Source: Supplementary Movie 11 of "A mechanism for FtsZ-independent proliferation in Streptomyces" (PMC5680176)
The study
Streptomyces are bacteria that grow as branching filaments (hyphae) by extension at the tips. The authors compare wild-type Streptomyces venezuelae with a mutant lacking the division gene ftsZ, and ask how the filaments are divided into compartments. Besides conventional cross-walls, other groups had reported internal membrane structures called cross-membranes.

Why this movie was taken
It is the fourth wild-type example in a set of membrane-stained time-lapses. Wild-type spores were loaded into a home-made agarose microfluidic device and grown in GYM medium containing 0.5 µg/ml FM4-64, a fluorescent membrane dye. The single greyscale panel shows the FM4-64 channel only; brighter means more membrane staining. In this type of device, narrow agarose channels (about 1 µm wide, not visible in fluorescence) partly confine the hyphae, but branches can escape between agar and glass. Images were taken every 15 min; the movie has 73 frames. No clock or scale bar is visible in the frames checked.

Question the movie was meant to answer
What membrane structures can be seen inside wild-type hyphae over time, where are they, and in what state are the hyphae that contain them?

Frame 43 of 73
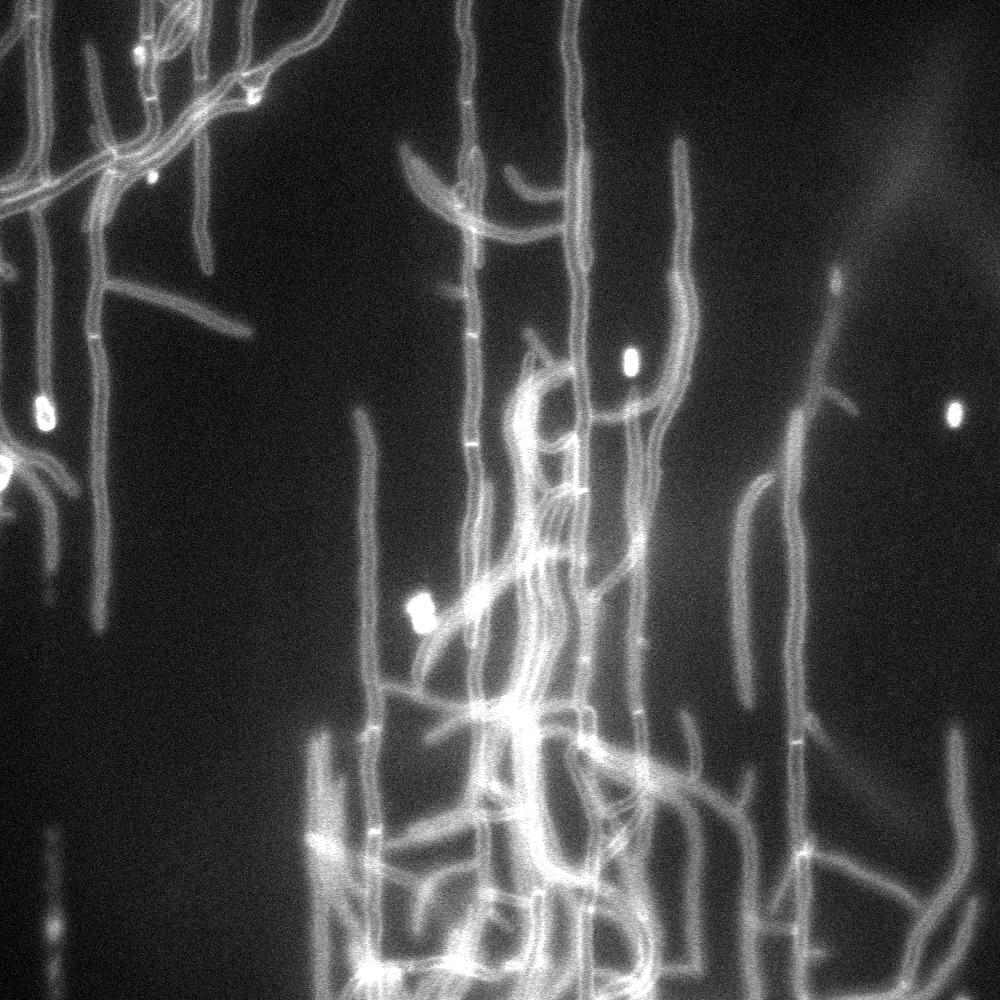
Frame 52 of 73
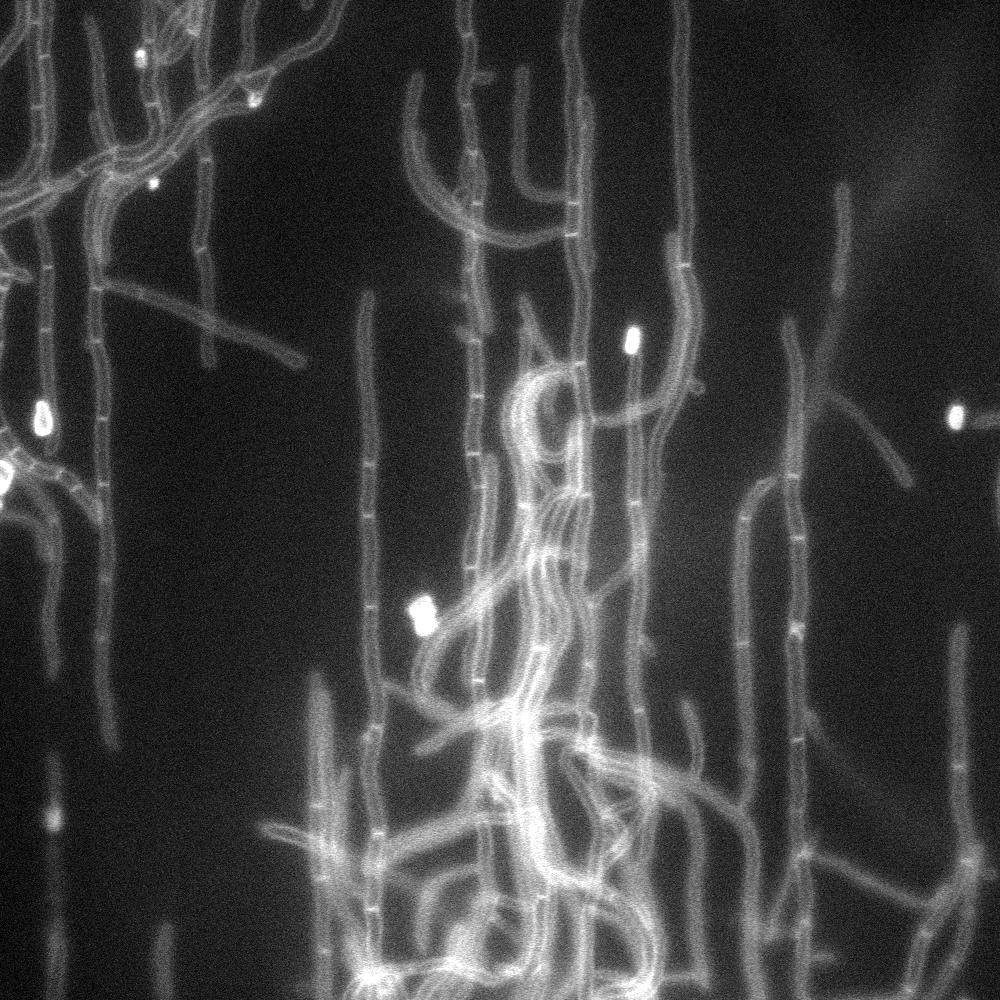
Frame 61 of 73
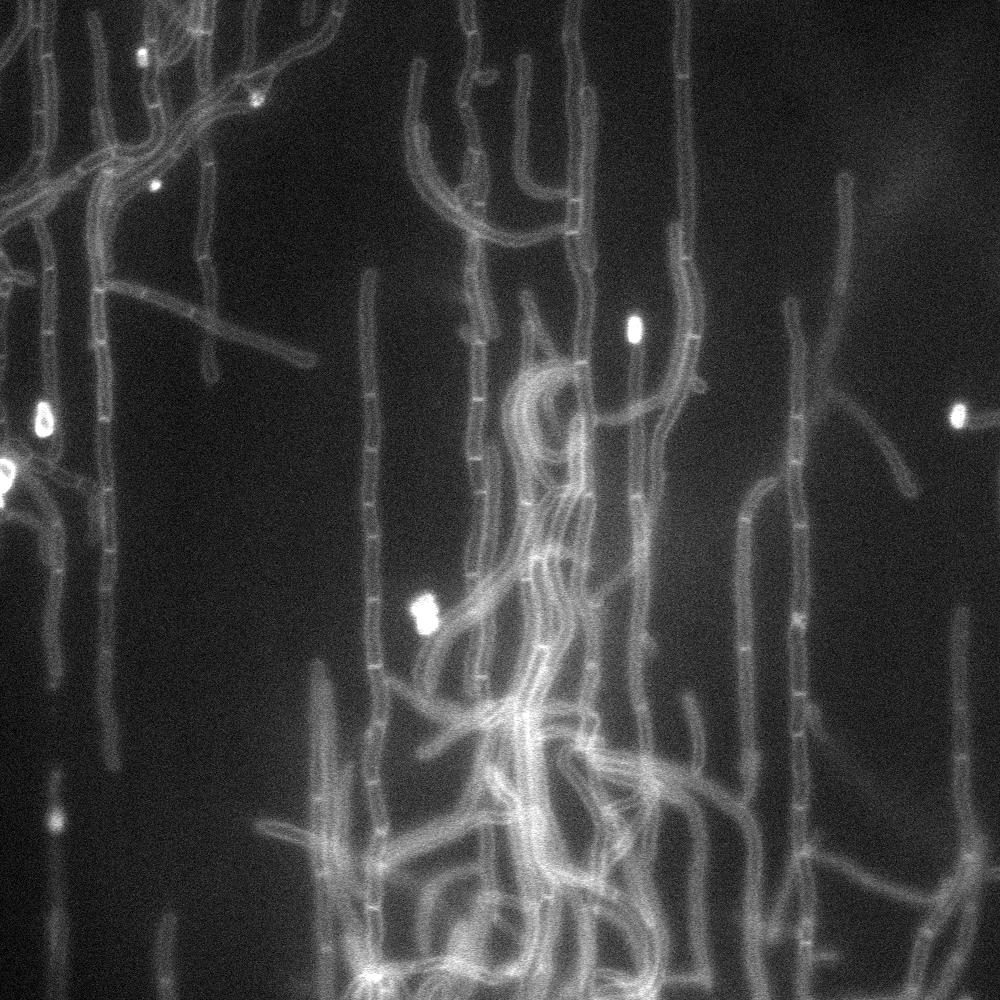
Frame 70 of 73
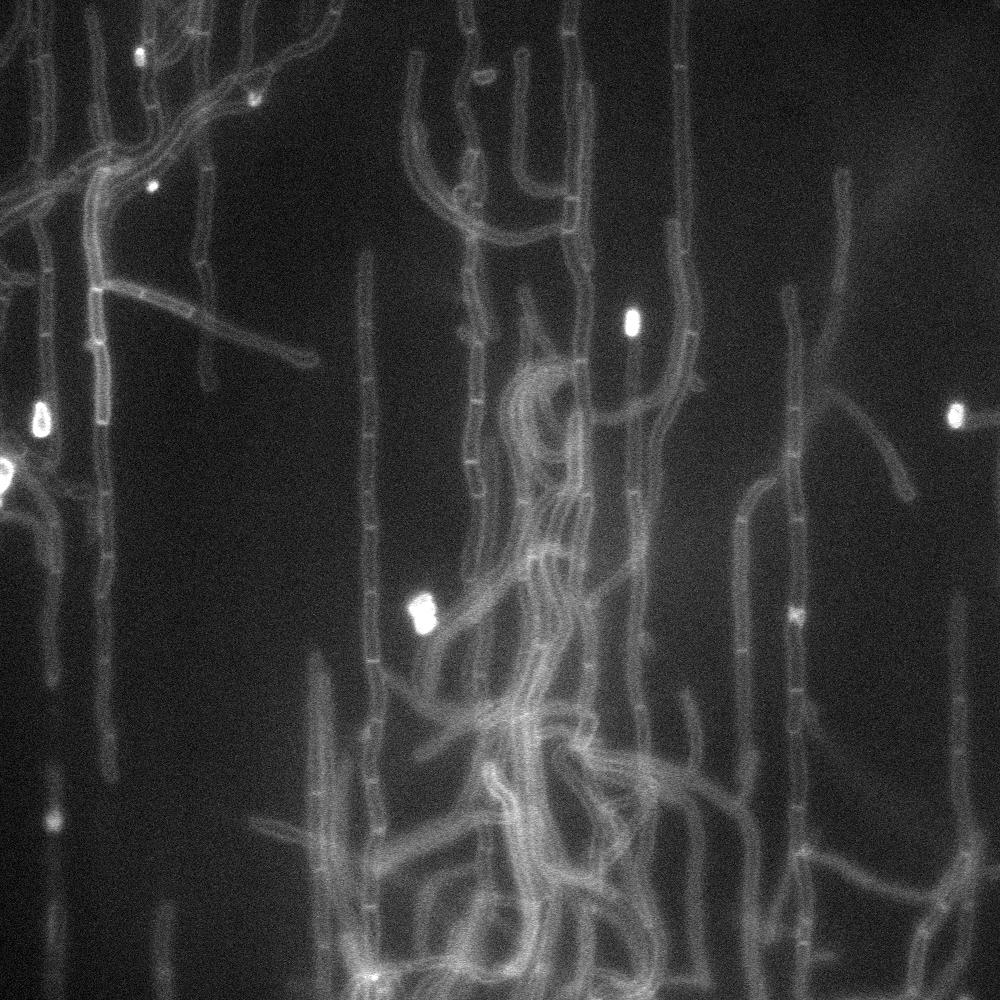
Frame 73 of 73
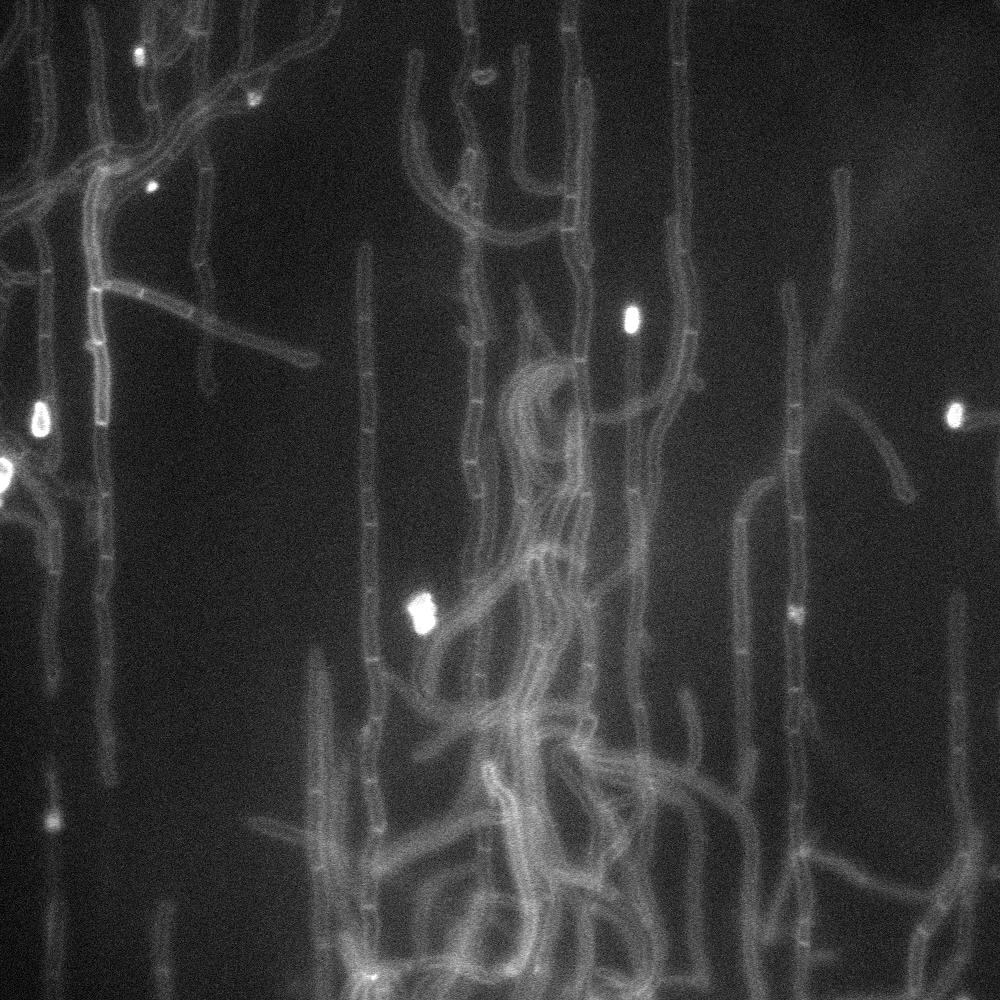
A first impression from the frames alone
Envelope injury stays inside compartments bounded by FM4-64 bands, and the isolated distal filament stays intact. FM4-64 staining jumps in adjoining compartments at about frame 59 and keeps rising while other hyphae fade. It ends sharply at one band along the hypha and at another in the side branch. By frame 61 one stained compartment had shortened by about 6% and its unstained neighbour had lengthened. The distal filament keeps its outline to the end. A band that contains damage and perhaps a pressure difference for more than 3 h would be a functional partition, not just a stained line. The turgor reading is inference. Two adjoining compartments staining together also suggests that the band between them is leaky, incomplete or a different kind of partition.

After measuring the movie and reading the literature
Cross-walls confine damage to a hyphal segment
In one bacterial filament a group of neighbouring compartments suddenly took up more membrane dye, while the filament beyond one sharp band stayed dim, grew slowly and formed a new band; the source paper already describes such containment, and the only additions are that some bands inside the group did not separate anything and one compartment shrank and then regained its length.

Leak, turgor loss and death cannot be tested in this movie: it has one dye and one frame per 15 min. What can be tested is where the dye rises, whether it stops at bands, and whether compartments change length.

Wild-type Streptomyces hyphae are divided by occasional cross-walls. In the upper-left hypha two compartments brighten abruptly at frames 59-60, to 1.9 and 1.6 times the neighbour, and end near 2.5 times. Unstained stretches of the same filament fade meanwhile. The signal stops sharply at one band on the main hypha (ratio 1.03 to 2.57) and at the second band of the side branch (1.17 to 2.22), but two bands inside the stained unit carry no step. So two of four measured bands contain it. At the same moment the lower stained compartment shortens by 6.7% and its neighbour lengthens by 5.1%. Some badly tracked compartments elsewhere show larger jumps, so the coincidence, not the size, is the evidence.

The first reader's account needs correction. The unit is larger than two compartments. The shortened compartment regains 99% of its length by the last frame, so a pressure difference held for three hours is not supported. Intactness of the distal filament is better supported than first stated: its tip still advances, though more slowly than before, and a new band forms in it from about frame 64.

Repetition is limited. Movie 9 shows three bounded-looking events, Movie 10 none. A sharp limiting band with a dim neighbour is resolved in one of those three, so two of four events in all; in both, the neighbour later gains a new band. The abrupt stretch of a neighbour was not reproduced in Movie 9. ΔftsZ Movie 5 loses its whole colony. The file listed as Movie 8 does too, so I did not count it as wild type.

The source paper already makes the main claim: wild-type lysis is confined to small compartments, staining jumps, efflux failure or access to both leaflets may explain it, and the compartment beyond a cross-wall keeps growing (Fig. 2a-c; Fig. 3b). Mixed permeability of septal membranes is published too.

What remains is one trace of shortening and recovery, and unequal containment by bands within one event. The cause is untested. I rate containment as likely (about 0.7) but known.

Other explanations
1. Loss of dye efflux or membrane potential without rupture. Likelihood 0.2. For: graded rise, length recovery, unchanged width. Against: abrupt length change at frames 59-61. FM4-64 alone cannot decide; needs a potential dye or SYTOX.
2. Overlapping hypha, focus or gain. Below 0.05 for C, D and branch. Against: steps at bands, opposite length changes, fading neighbours. The upstream part (y 170-280) lies beside other hyphae and is less secure.
3. Bands inside the unit are leaky or incomplete, so one connected unit failed. About 0.5. For: bands 342 and 53 carry no step; in Movie 9, bands at y about 175 and 857 have bright signal on both sides from the first bright frame, though that signal is saturated or nearly so. Against: compartments could have been hit independently between frames; 15 min sampling cannot tell.
4. Passive pull from neighbouring growth. 0.1 for the length change alone; does not explain the stain step.

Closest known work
PMC5680176 (opened, source; nearest): same containment, same dye explanation, neighbour keeps growing. Left as new: one length trace (shortening 6.7%, recovery to 99%) and unequal containment by bands within one event. 
PMC4909990 (opened, passages): FRAP of GFP in S. coelicolor, 71% of tested cross-membranes permeable and 29% impermeable, cross-walls said to be likely permeable. Gives a basis for some bands containing and others not; no injury followed. 
PMC7541840 (opened, passages): cryo-ET of S. albus, 4 of 8 vegetative septa had 2-5 junctions with 9 nm lumen. Structure only. 
PMC4990651 (opened, passages): alternating propidium iodide-permeable and impermeable segments of about 1 µm in S. coelicolor; no live single event in the passages read. 
PMC8748795 (opened, passages): sepX mutant without cross-walls lyses frequently and is less fit; genetic.

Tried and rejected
Global gain, bleaching and drift: rejected by internal controls and registration. Diameter as a turgor readout: no change, but no positive control, so uninformative. Delayed compartment-to-compartment spread: threshold onsets suggested it (C and D 59, Br1 63, Br2 64), but local normalisation shows a small branch rise already at 59-60 and a common second rise from about 65; not established. Band age deciding containment: band 342 is present at frame 40 yet carries no step, while limiting band 423 appears only at about frame 47. Neighbour stretch in Movie 9 event 1: no abrupt edge shift, only a slow one, 240 to 233, and the edge of a near-saturated signal is a poor length marker. Automated tracking on hyphae L, R and x640 gave jumps up to 26% and was not used as a null.

